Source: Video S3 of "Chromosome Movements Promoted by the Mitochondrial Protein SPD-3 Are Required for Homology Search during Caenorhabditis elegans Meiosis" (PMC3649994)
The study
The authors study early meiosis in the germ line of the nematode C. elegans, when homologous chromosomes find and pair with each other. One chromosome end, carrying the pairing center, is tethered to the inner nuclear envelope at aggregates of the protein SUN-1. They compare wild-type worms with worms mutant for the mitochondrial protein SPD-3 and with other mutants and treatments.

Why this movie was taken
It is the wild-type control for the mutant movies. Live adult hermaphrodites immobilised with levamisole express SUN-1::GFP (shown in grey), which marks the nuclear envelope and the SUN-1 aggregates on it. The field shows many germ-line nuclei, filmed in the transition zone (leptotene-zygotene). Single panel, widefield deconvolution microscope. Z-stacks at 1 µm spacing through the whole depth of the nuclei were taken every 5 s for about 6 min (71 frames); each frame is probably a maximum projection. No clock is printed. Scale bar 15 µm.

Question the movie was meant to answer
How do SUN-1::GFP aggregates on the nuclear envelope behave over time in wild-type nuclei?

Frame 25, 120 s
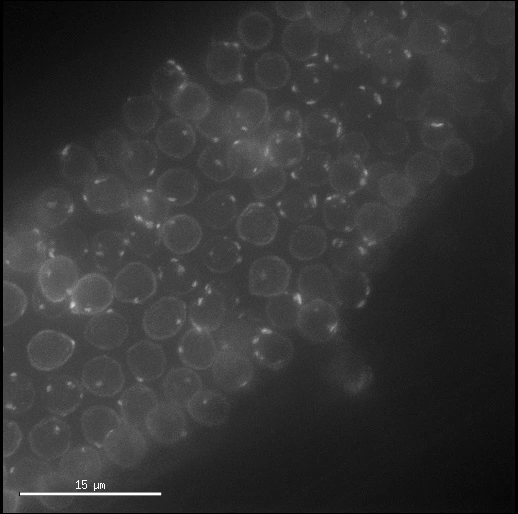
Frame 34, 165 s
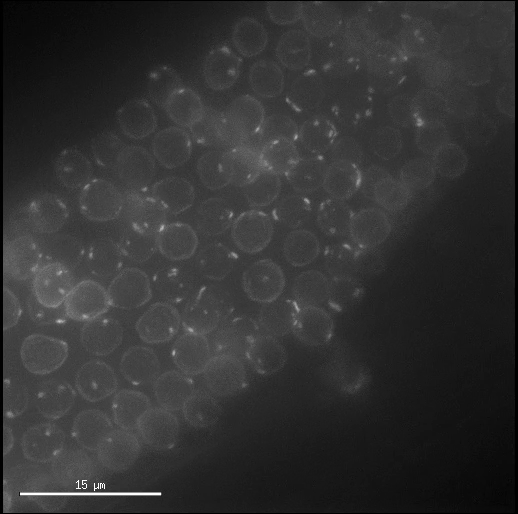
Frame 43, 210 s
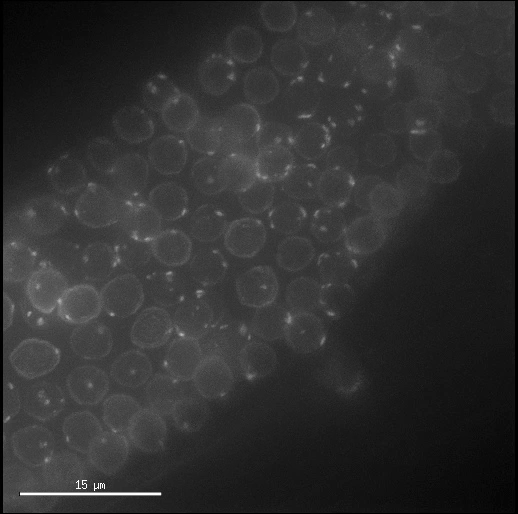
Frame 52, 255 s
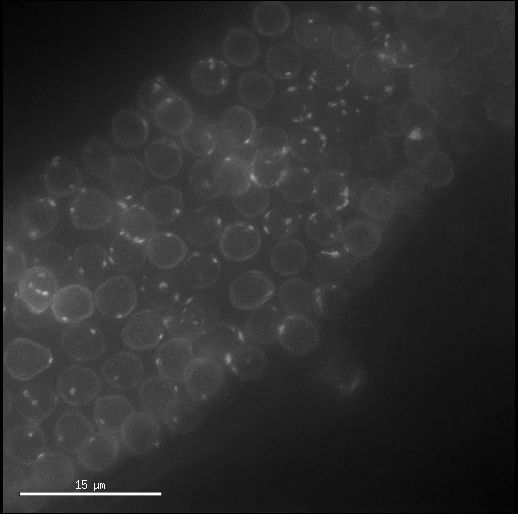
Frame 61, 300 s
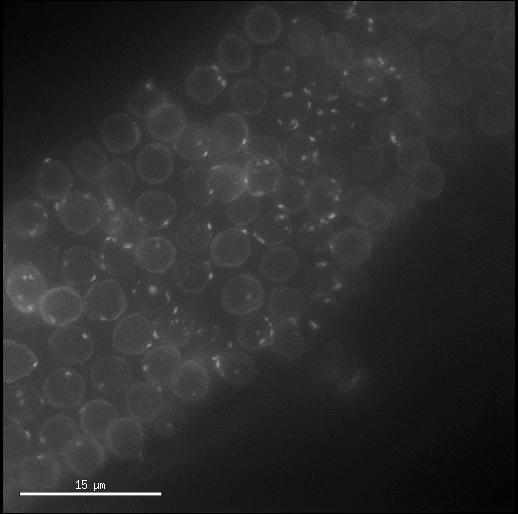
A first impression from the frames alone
Nuclear envelopes are drawn into transient points with no bright SUN-1 patch at the tip. Frames: at least three smooth nuclei become pear-shaped or single-cornered for roughly 10-35 s and then round up. Their one bright spot lies on the face or elsewhere on the rim, in the first case roughly opposite the tip. The notes recorded one such case, and the contact sheets suggest it recurs. Knowledge: earlier work links outward pulling to SUN-1 patches. Inference: force may also reach the envelope through SUN-1/ZYG-12 bridges too sparse to form a visible aggregate, or through unattached microtubules or neighbour pressure. If so, aggregates mark chromosome attachment rather than every force site, and a bent envelope is not itself evidence of a pulled chromosome end.

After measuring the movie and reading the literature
Nuclei form brief points without a SUN-1 patch
In a normal worm's germ line, some nuclei are briefly drawn into a small corner, for about 10 to 30 seconds, while the bright protein patch that usually marks a pulled chromosome end sits somewhere else on the nucleus.

Early in worm meiosis each chromosome is held to the nuclear envelope by one end, where SUN-1 gathers in bright patches that dynein moves. Such a patch can pull the envelope outward (PMC2991264). Are nuclei also drawn into points where there is no patch?

What cannot be settled comes first. Nothing here labels chromosome ends, microtubules or cell borders. The one dynein test available goes against a dynein cause: after dhc-1 RNAi, corner size equals that of its control (p=0.84, 9 and 7 nuclei). The sun-1(jf18) mutant is below this movie but about equal to the same control. The mechanism is therefore untested.

The points themselves are real in three of three nuclei checked. At 90-95 s one nucleus becomes pear-shaped, its only bright spot roughly opposite the tip. From about 110 to 135 s another keeps one corner in the same place and then rounds up, its spot on the face. Near 310-330 s a third corners away from its spot. The corners stand 0.1-0.25 µm beyond a smooth fit. Tip SUN-1 is 0.9-1.5 times the rim median, against nearly five for a patch. A scan found 24 patch-free corners in 14 of 34 nuclei, an upper figure that includes crowding and fit errors. Not all corners lack a patch: 9 of 17 in the control movie S8 carry one.

The best evidence for an active cause is azide. There 0 of 23 nuclei formed a patch-free corner in 112 nucleus-minutes, and corner size is 0.82 px against 1.45 px in its control (p=2.9e-6). This is one worm each, with sharper rims than in this movie, and azide stops all ATP-dependent motion, including motion that might blur a stack. It argues against passive packing but does not name the motor.

Published work says autosomal SUN-1 patches dissolve in early pachytene while the X patch remains (PMC3591285). Smooth single-spot nuclei may be at that stage, and their chromosome ends, still attached but without a patch, may still be pulled. This is inference. The first reader's claim that a bent envelope is no evidence of a pulled chromosome end is not supported, because a missing patch does not show a missing end.

The paper measures aggregate tracks, arcs and speeds, not envelope shape. Seven searches found no report of patch-free points in wild-type worm nuclei. What is left as new is small: corners without a visible patch at the tip. A pairing-centre marker with acute dynein depletion would decide their cause.

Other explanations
(1) Force at LINC bridges with no chromosome end: about 10-15%; not excluded, not shown, since no pairing centre is labelled.
(2) Neighbour pressure or partition walls: about 15%. For: n23 is moulded against neighbours. Against: A and B point into open space between nuclei and change in seconds; closely spaced azide nuclei are round. Plasma membrane is not labelled.
(3) Distortion by nuclear motion while planes were taken, or a small patch dimmed between planes: about 10-15%. For: 1 µm planes in sequence, double rims in some frames such as A at frame 20. Azide also stops nuclear motion, so the azide result does not exclude this. Against: B keeps one corner for six frames; maximum projection (Methods) should keep a bright patch.
(4) Fit noise: cannot explain A-C, seen by eye; may explain some of the 24 automatic hits. S10 has better-defined rims than main (0.070 against 0.057), which may exaggerate the azide contrast.
(5) Published aggregate-led deformation: explains patch-tipped corners (9 of 17 in S8), not A-C.

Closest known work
Nearest, PMC2991264 (opened): moving SUN-1::GFP aggregates pull C. elegans chromatin and envelope outward. Same tissue, label and kind of deformation; there the tip carries a patch. New here: three corners whose tip carries none.
PMC3591285 (opened): autosomal SUN-1 aggregates dissolve in early pachytene, the X one remains; staging only.
PMC10337908 (opened): LINC and dynein force deforms and collapses late-prophase nuclei lacking lamin, with SUN-1/ZYG-12 capped on one side.
PMC8656277 (opened): budding yeast telomere-led envelope deformation, and cited protrusions with or without a chromosome; actin-driven.
PMC5920155 (opened): no match for deformation, shape or roundness; abstract says lamina loosens when chromosomes move.
PMC6527391 (abstract only): chromosome ends stay motile until late pachytene after DEB-1 depletion.

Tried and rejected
First tracking run hit its time limit with 6-10 nuclei per movie and was replaced by a batched version. Fraction of frames over 1.8 px dropped: dhc-1 (0.049) matched main (0.054), partly from one nucleus beside a bright cluster. Ellipticity and shape change did not separate dhc-1 clearly from its control. Against the reading: dhc-1 equals S6; sun-1(jf18) about equals S6; S6 is itself below main (p=0.017), so controls vary; 9 of 17 corners in S8 carry a patch; C has a slightly raised tip (up to 1.53); the detector misses B and catches crowding; rim quality differs between movies; events in one nucleus are not independent; each movie is treated as one worm.

